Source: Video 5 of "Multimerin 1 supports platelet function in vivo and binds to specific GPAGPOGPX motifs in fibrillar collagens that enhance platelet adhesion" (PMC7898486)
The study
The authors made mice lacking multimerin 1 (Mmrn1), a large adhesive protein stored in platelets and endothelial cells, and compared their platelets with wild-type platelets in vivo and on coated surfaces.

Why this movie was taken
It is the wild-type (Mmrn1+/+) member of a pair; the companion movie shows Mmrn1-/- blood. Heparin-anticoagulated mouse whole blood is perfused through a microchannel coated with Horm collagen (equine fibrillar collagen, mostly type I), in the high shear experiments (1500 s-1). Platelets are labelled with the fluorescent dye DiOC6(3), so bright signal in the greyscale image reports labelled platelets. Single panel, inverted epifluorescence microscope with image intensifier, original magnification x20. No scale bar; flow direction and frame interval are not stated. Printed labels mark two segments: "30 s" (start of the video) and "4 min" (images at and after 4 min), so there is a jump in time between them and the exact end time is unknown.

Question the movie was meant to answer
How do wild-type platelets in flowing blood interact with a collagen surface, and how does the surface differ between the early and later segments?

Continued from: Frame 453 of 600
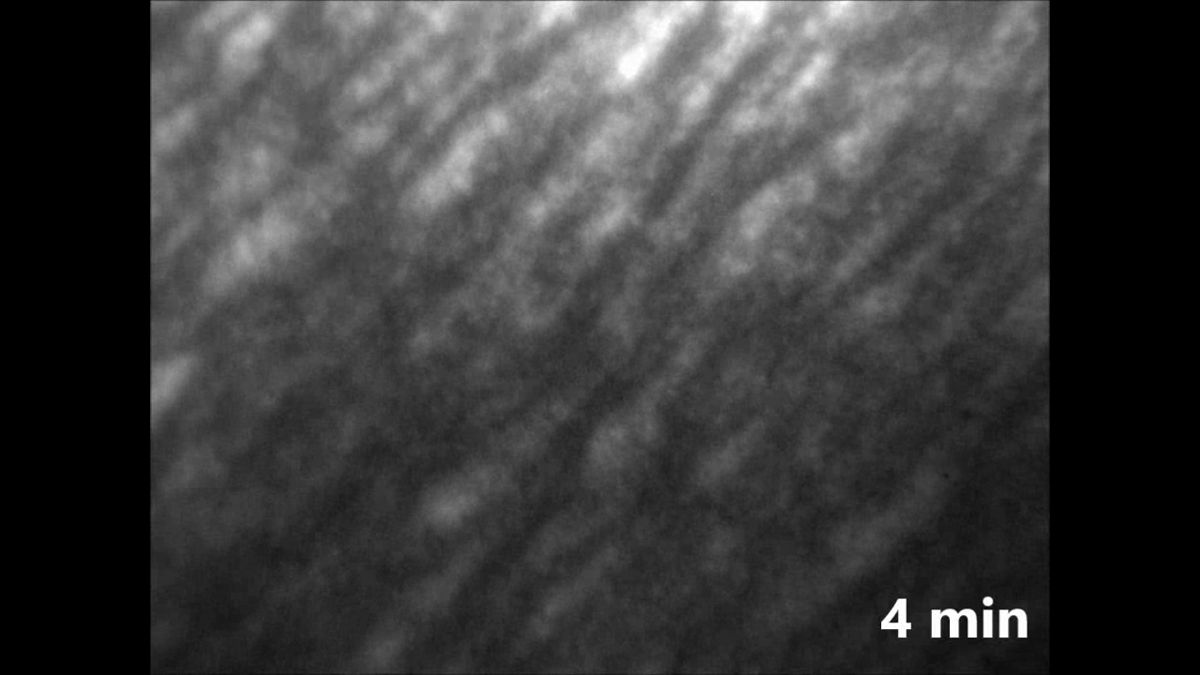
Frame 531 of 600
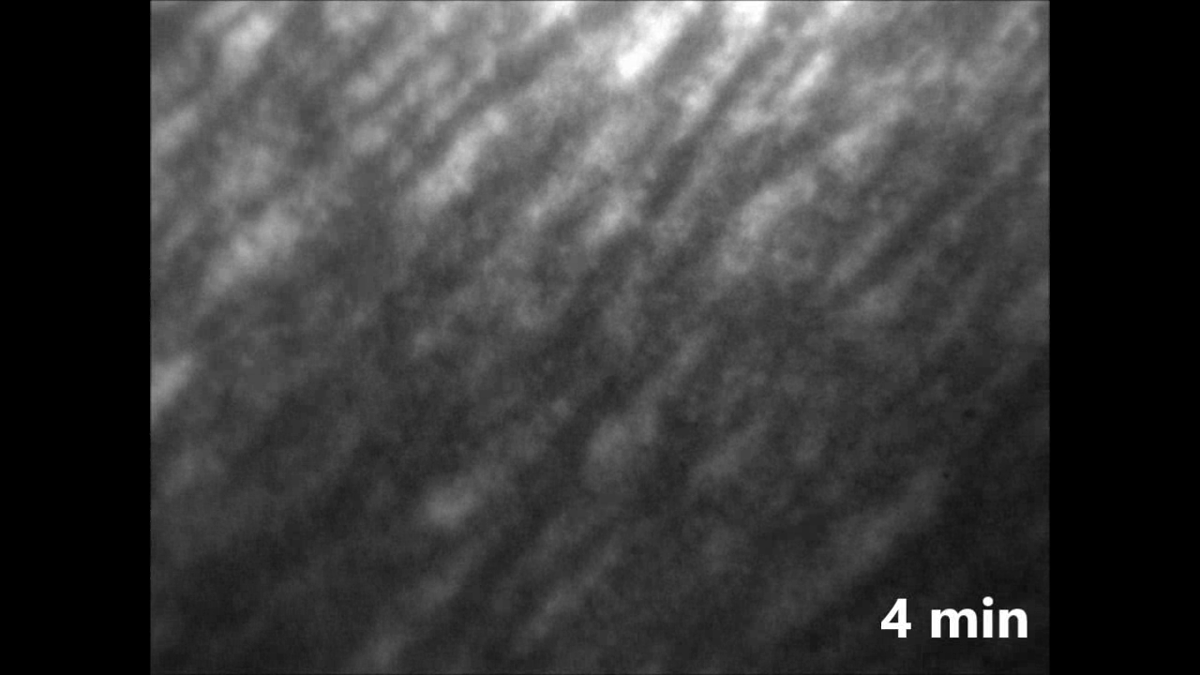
The wild-type aggregates remain anchored and intact, now for nearly 8 s of the later segment if playback is near real time, and continue to gain platelets at their margins. The same elongated DiOC6(3)-labelled masses keep their places and separating lanes, with no embolus or merging visible. Around frame 473 a compact spot appears within one mass near the best-lit edge and stays, and the flank of another fills in over several images and keeps its gain. Both are probably single platelets or small groups joining, since they outlast the passing haze. The ring-like outline near the side of the field also persists, with the spot added earlier as part of it, which weakens a reading of noise.

The saturating glows that repeatedly crossed the early platelet layer have not recurred in the later images I can follow. Fewer labelled leukocytes or loose clumps may be passing, but a lower camera gain or the brighter thrombi beneath could also hide them. The change from early to late is therefore safest to judge by platelet organisation, from small separate clusters to broad aggregates, rather than by brightness.

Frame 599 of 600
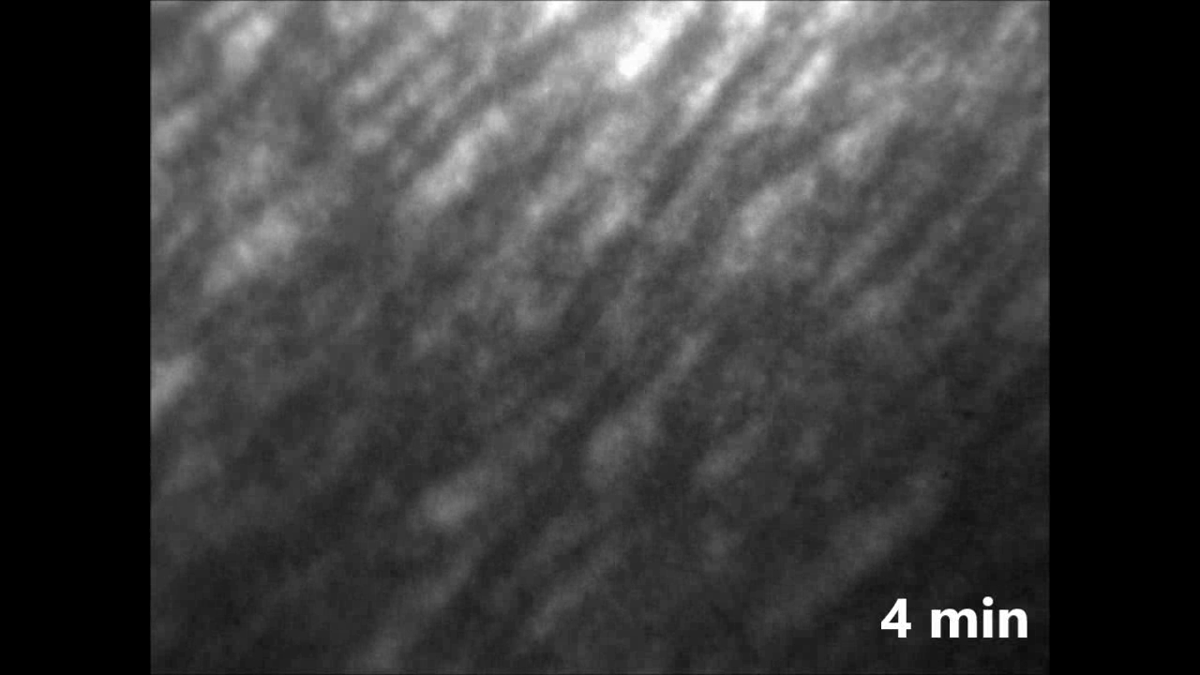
The wild-type thrombi stay anchored to the collagen to the end of the clip, about 10 s of the later segment if playback is near real time, with no embolus or merging seen. Near frame 581 a narrow aggregate close to the best-lit edge catches a compact labelled spot, probably a platelet or small clump. It appears within one image, shifts slightly downstream along the aggregate and then stays to the end, so haze or a focus shift does not explain it. Recruitment through αIIbβ3 is likely but not shown.

A diffuse glow saturates the masses at that edge shortly before and then fades, leaving them in place, so labelled leukocytes or clumps probably still pass.

Overall, wild-type platelets went from small, firmly held clusters to broad, cohesive aggregates, nearly all of it during the unrecorded minutes. Both filmed segments show the process that could build them: single platelets caught on or beside earlier ones, with few leaving. Multimerin 1's share in that growth cannot be judged without the knockout movie.

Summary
At high shear, platelets are known to tether to collagen through GPIb and collagen-bound VWF, then activate and arrest through GPVI and α2β1. Released ADP and thromboxane help recruit more platelets through αIIbβ3. The movie shows cell behaviour, not these molecules.

In the "30 s" segment (frames 1–300, roughly 10 s if playback is near real time), wild-type platelets were already attached as small spots and short oblique clusters. Nearly all of about 170 recognisable spots persisted, which fits firm arrest. The layer also grew: about thirty places gained lasting signal and about three lost it. A few newly caught spots crept roughly one spot-width in a second or so, then stopped. Labelled material, probably leukocytes or loose platelet clumps, repeatedly passed above without visibly dislodging the layer.

After the cut at frame 301, broad, elongated aggregates occupied the same field at and after 4 min, separated by dimmer lanes. They stayed anchored for another 10 s or so, with no clear embolus, and gained a few more spots. Most growth still happened in the unrecorded minutes. Soft outlines suggest thickness, but focus could contribute.

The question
The movie answers the question partly. Wild-type platelets adhere stably to collagen early, recruit others one by one (frames 38, 134, 188), and later form broad, flow-resistant aggregates (frames 377–599) that still catch platelets (frames 434, 581). Late masses tend to lie where early clusters lay, so growth on earlier platelets is likely, although single clusters cannot be matched to single masses. The initial capture and most of the recruitment are missing, as is any detachment between segments. Haze, uneven illumination and possible focus or gain differences prevent reliable estimates of coverage, thrombus height or platelet number. This is one wild-type field, so multimerin 1's contribution cannot be judged without comparing the knockout movie and replicates.

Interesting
First, newly caught platelets creep along the shared axis in one direction, away from the best-lit edge, in both segments. In the companion movie a bright straight edge, probably the channel wall, runs along the same axis. I am fairly confident that clusters and aggregates elongate along flow; aligned collagen could still contribute. Rotating the coated surface relative to flow while imaging collagen would separate these.

Second, one platelet-sized spot appears at the tail of a bright cluster at frame 134, creeps downstream until about frame 158 and then stays to frame 300. This looks like GPIb-VWF translocation giving way to integrin-supported arrest, perhaps favoured by the cluster's disturbed flow. I am confident of the motion, not of the receptors. Fast imaging of sparsely labelled platelets with and without GPVI, α2β1 or αIIbβ3 blockade would test it.

Third, one rounded body stays put throughout the early segment, without its neighbours' elongation, but cannot be identified later. It could be a compact aggregate or an adherent leukocyte. DiOC6 also stains nucleated cells, and in other collagen flow chambers at low shear granulocytes crawl at only about 0.1 µm/s [PMC8819951], too slow to notice in 10 s. I am confident it persists early, not of its identity or fate. CD41 and CD45 labelling with continuous recording would distinguish these possibilities.

